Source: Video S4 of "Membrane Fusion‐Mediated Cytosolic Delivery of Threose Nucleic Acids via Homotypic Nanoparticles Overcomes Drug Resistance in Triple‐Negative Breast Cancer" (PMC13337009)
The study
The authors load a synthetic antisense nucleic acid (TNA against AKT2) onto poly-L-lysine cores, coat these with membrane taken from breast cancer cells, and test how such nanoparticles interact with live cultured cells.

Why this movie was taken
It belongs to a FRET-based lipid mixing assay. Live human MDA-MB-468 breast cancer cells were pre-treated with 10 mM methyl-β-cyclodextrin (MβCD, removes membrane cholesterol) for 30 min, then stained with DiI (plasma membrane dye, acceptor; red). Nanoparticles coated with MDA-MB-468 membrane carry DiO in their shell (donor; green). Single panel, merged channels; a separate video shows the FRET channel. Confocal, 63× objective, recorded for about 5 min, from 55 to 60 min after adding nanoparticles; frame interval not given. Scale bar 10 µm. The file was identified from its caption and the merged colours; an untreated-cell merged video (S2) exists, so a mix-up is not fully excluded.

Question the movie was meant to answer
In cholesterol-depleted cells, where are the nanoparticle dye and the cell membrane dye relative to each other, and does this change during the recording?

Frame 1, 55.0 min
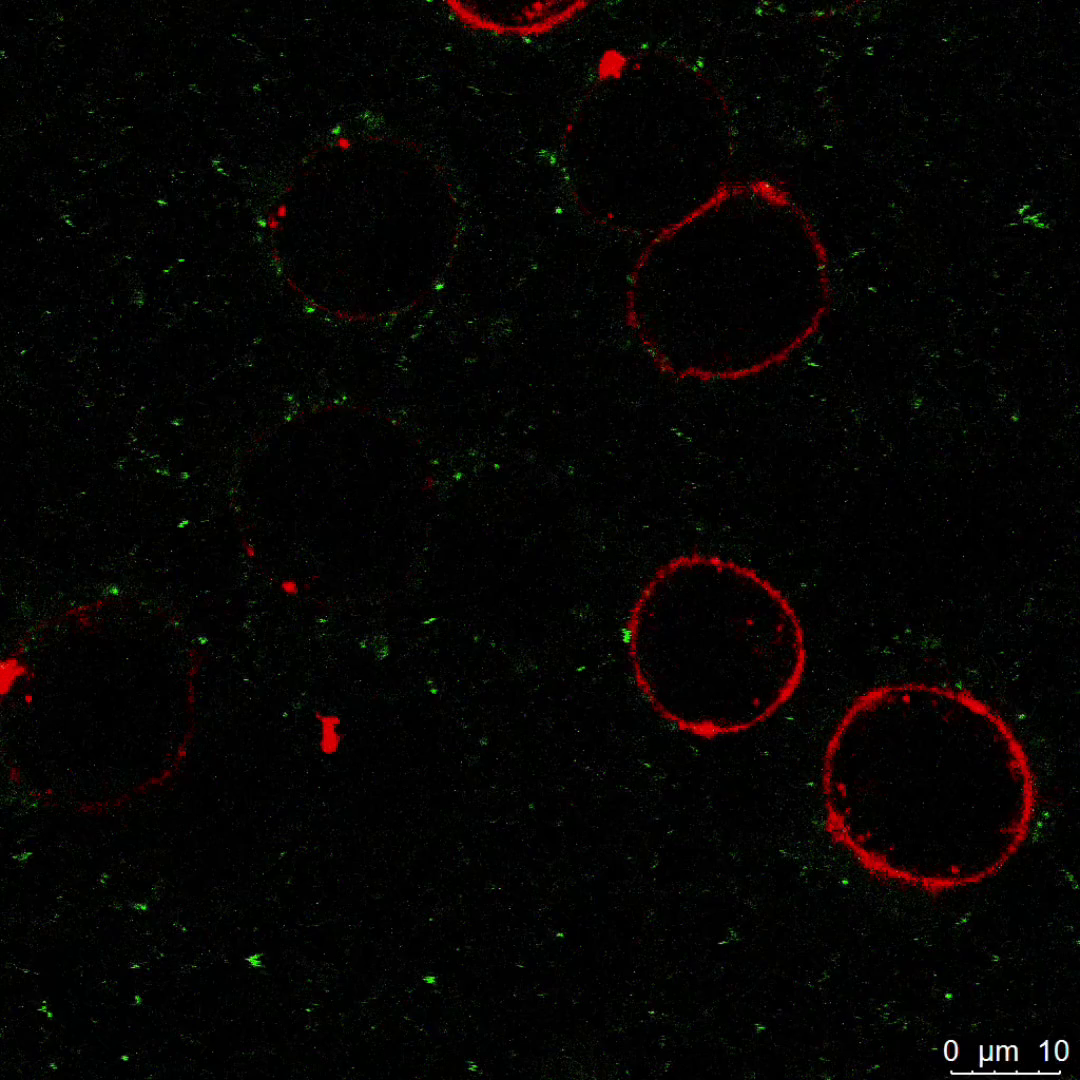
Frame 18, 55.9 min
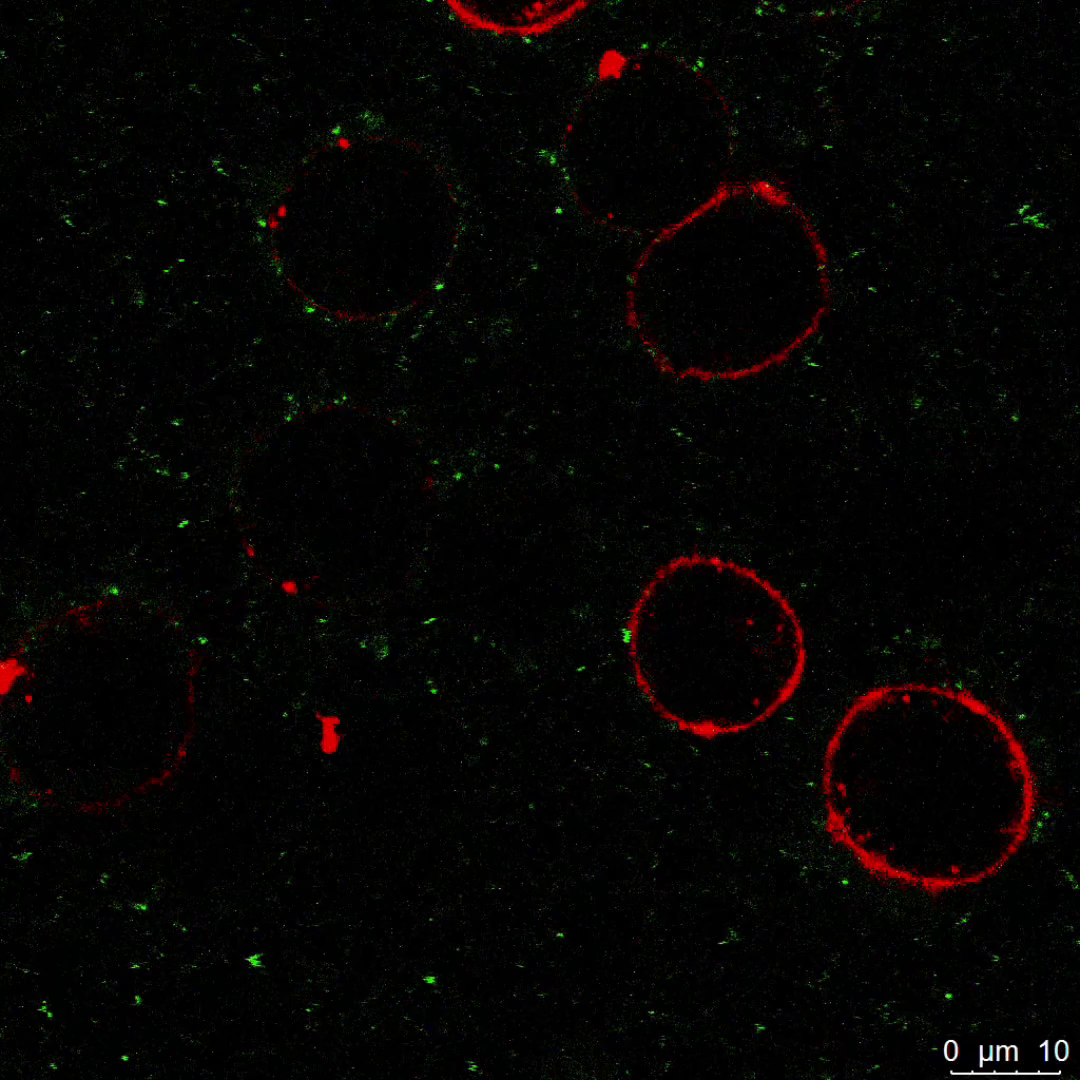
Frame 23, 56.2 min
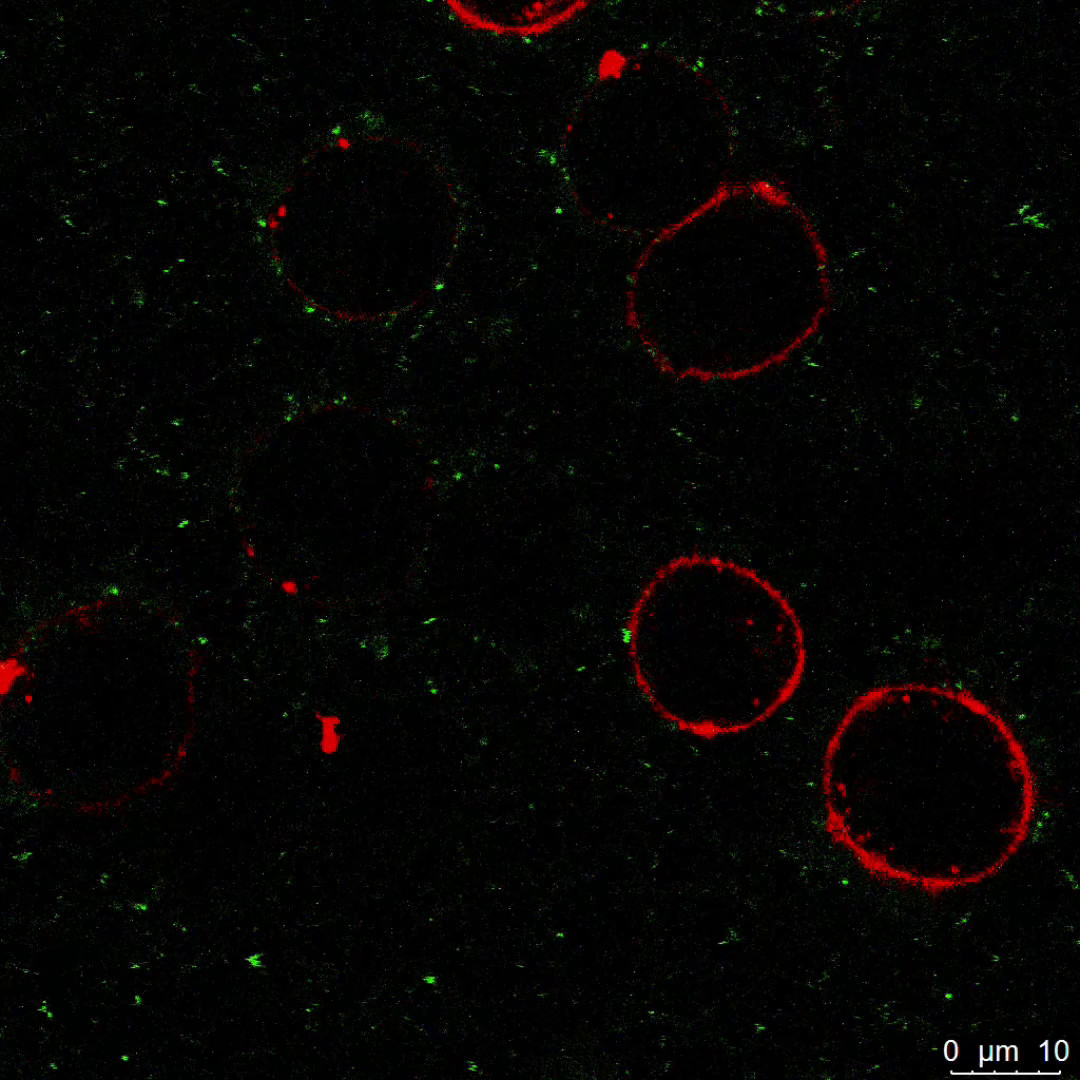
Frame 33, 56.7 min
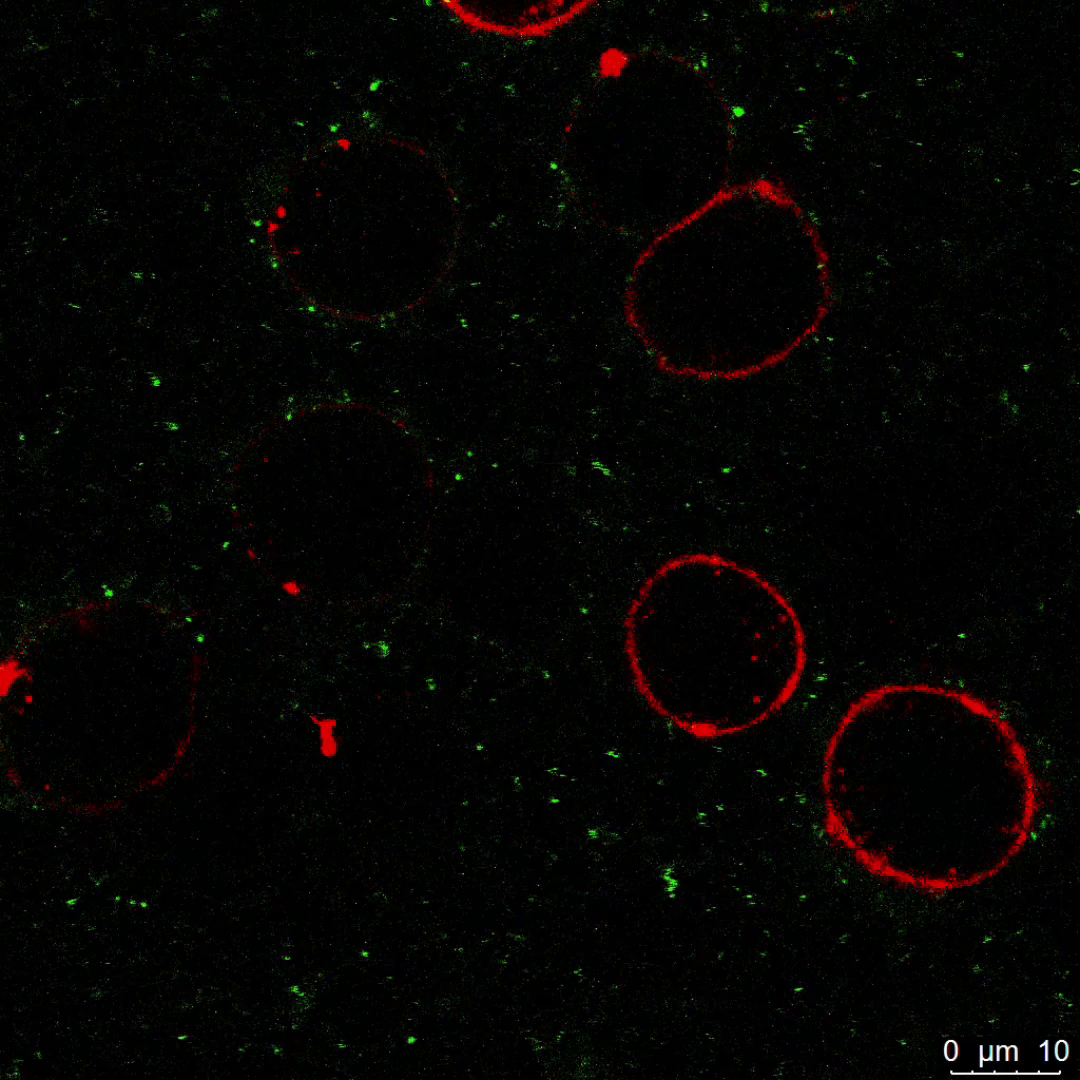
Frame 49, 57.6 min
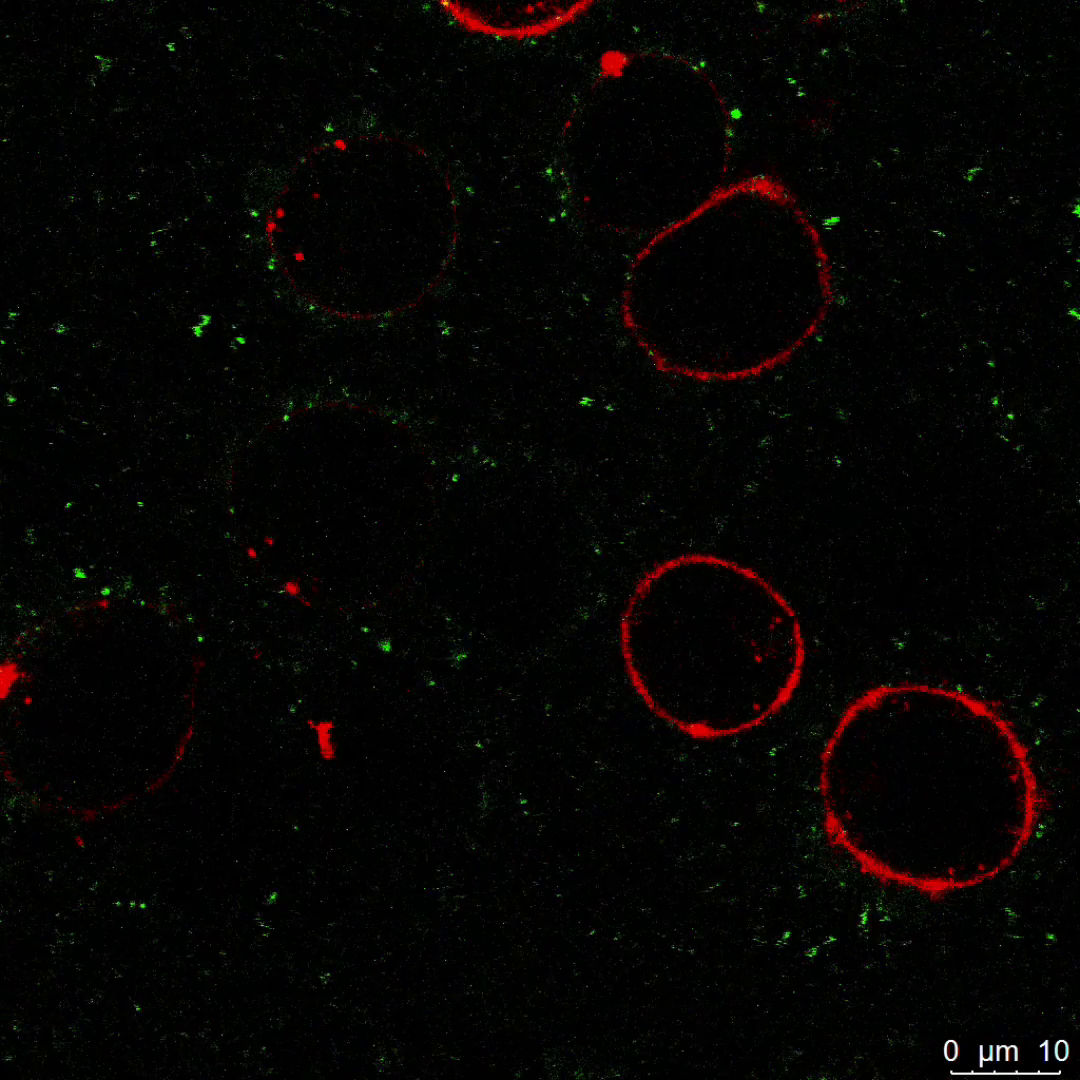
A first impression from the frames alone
Strongly stained cells widen in cross-section while a faint cell does not. Read by eye from the contact sheets, the middle strongly stained cell is about 5% wider at 59.3-60.0 min than at 55.0 min, mainly through its left rim. The strongly stained cell beside the uppermost faint cell also widens by several percent, and the lowest one by only about 2%. The upper-left faint cell stays the same or shrinks slightly. The earlier notes treated the outlines as almost fixed. Possible causes are swelling (cholesterol removal is known to alter volume-regulated anion channels), release of membrane folds, settling of rounded cells, or a focus shift toward their equators. The unequal changes argue against simple magnification or lateral drift, but cells of different heights could respond differently to one focus shift. A volume response in only some cells would change membrane tension, which itself affects fusion and uptake.

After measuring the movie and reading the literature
Brightly dyed cells look wider within five minutes
In one field of cholesterol-stripped breast cancer cells, the outlines of three of three brightly dyed cells grew 4-9% in area over about five minutes while none of four faintly dyed neighbours grew by the end, but a single optical slice cannot say whether the cells swelled, changed shape, or were cut at a different height.

No test in this material can separate swelling from a change of slice height: there is no z-stack, focus record or volume dye. What can be counted is this. In one field, 3 of 3 complete strongly stained cells widened and 0 of 4 faintly stained cells did by the last scan.

The 96 frames hold five separate scans. Tracing the middle of the DiI rim gives area gains of 7.7, 8.3 and 4.0%, with resampled lower limits above 3%. Inner and outer rim edges agree, so this is not a thicker rim. Image registration gives 7.8, 8.6 and 4.8%, and -2.2 to +0.8% for the faint cells; an added 8% is recovered in every faint cell, so their lack of growth is a meaningful negative. Two results blur the split: tracing suggested about 6% growth in the dimmest faint cell, unconfirmed by registration, and another faint cell was about 2% larger in mid-movie. A fourth strong cell, cut by the frame, shows a wider chord.

A round cell looks larger when cut nearer its equator. The cells share nearly one time course, which one focus displacement of 0.5-2 µm can fit, but with free cell heights that fit is permissive. Debris dims by 30% as cells widen and puncta come and go. Against a moving slice, growth does not follow radius, rims do not narrow, a faint cell touching an expanding one stays constant, and a blob on it regains its brightness while the neighbour remains enlarged. The middle cell expands almost only leftwards, as in local shape change.

The split by staining has p = 0.029, the minimum possible, with cells that are not independent, and strong cells lie mainly on the right, so dye load and field tilt are confounded. The one usable untreated cell gains about 2% by elongating and neither replicates nor excludes the effect.

Cholesterol-dependent channel swelling is a poor lead: all cells received MβCD, and depletion is reported to enhance VRAC. The nearest opened result is faster hypotonic swelling of MβCD-treated myocytes. The paper's text and supplement report no cell size for this assay; Figure 6 could not be opened.

I commit to slice height as the likeliest main cause (50%), then volume gain (25%) and shape change (20%). The practical point is that rim position in this movie is not a fixed reference.

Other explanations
1. Shape change without volume gain (spreading, one-sided bulging, contact remodelling), about 20%. FOR: lopsided growth; the middle cell moved 0.70 µm on its left and -0.03 µm on its right; x growth exceeds y in all three; the untreated cell elongates. AGAINST: all three strong cells gain net section area, though that does not exclude flattening.

2. Real volume gain, any cause, about 25%. If isotropic, +4-9% area would be about +6-13% volume (inference). FOR: 3 of 3 strong cells regardless of radius; brightness rank fits better than size. AGAINST: no z information; signs of a moving slice; growth flattens or slightly reverses by exposure 5 in the lowest cell.
 - 2a. MβCD/VRAC swelling, about 8%: against it, all cells received MβCD and 0 of 4 faint cells grew by the end; published depletion enhances VRAC, which should oppose swelling (inference).
 - 2b. DiI-dose-dependent photodamage or membrane unfolding, about 10%: r = 0.84 with log rim brightness, but r = 0.71 with position in x, because strong cells lie mainly to the right; dye load and field tilt are confounded. No light-dose data; no blebbing noticed.

3. Tracing, brightness or magnification artefact, under 5%: two methods agree for strong cells and a synthetic change is recovered in both classes.

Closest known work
Nearest: PMC2788708 (opened by keyword): MBCD-treated rat ventricular myocytes swell faster in hypotonic medium and lyse sooner, attributed to lost caveolar membrane reserve. Same drug and 2-D size readout; differs in hypotonic challenge, cell type, and no staining dependence. What is left as new is only an unequal, minute-scale section widening in strongly versus faintly DiI-stained cells, cause unresolved.
PMC8517123 (opened by keyword): cites Levitan 2000 and Klausen 2006 that cholesterol depletion enhances VRAC.
PMC5819249 (opened by keyword): MβCD changes MDA-MB-231 morphology, reversed by cholesterol; no minute-scale area in the passages read.
PMC7835517 (opened by keyword): VSOR/VRAC review; only a cholesterol reference found.
PMC8161535, PMC4023042 (search text only): cyanine mitochondrial phototoxicity; DiI labelling. 
PMC7170513 not available.

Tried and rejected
Rim thickening or brightness. Global magnification (faint cells unchanged). Insensitivity of registration in faint cells (8% addition recovered as 8-10%). Simple size-based sphere geometry (r = -0.32). Mid-left faint growth by tracing, not reproduced by registration. Fixed-threshold chord of the cut strong cell, replaced by relative thresholds. Repeated scans: green correlation between exposures only 0.17-0.21. S3 as focus monitor: essentially black. Literature searches found no direct match.

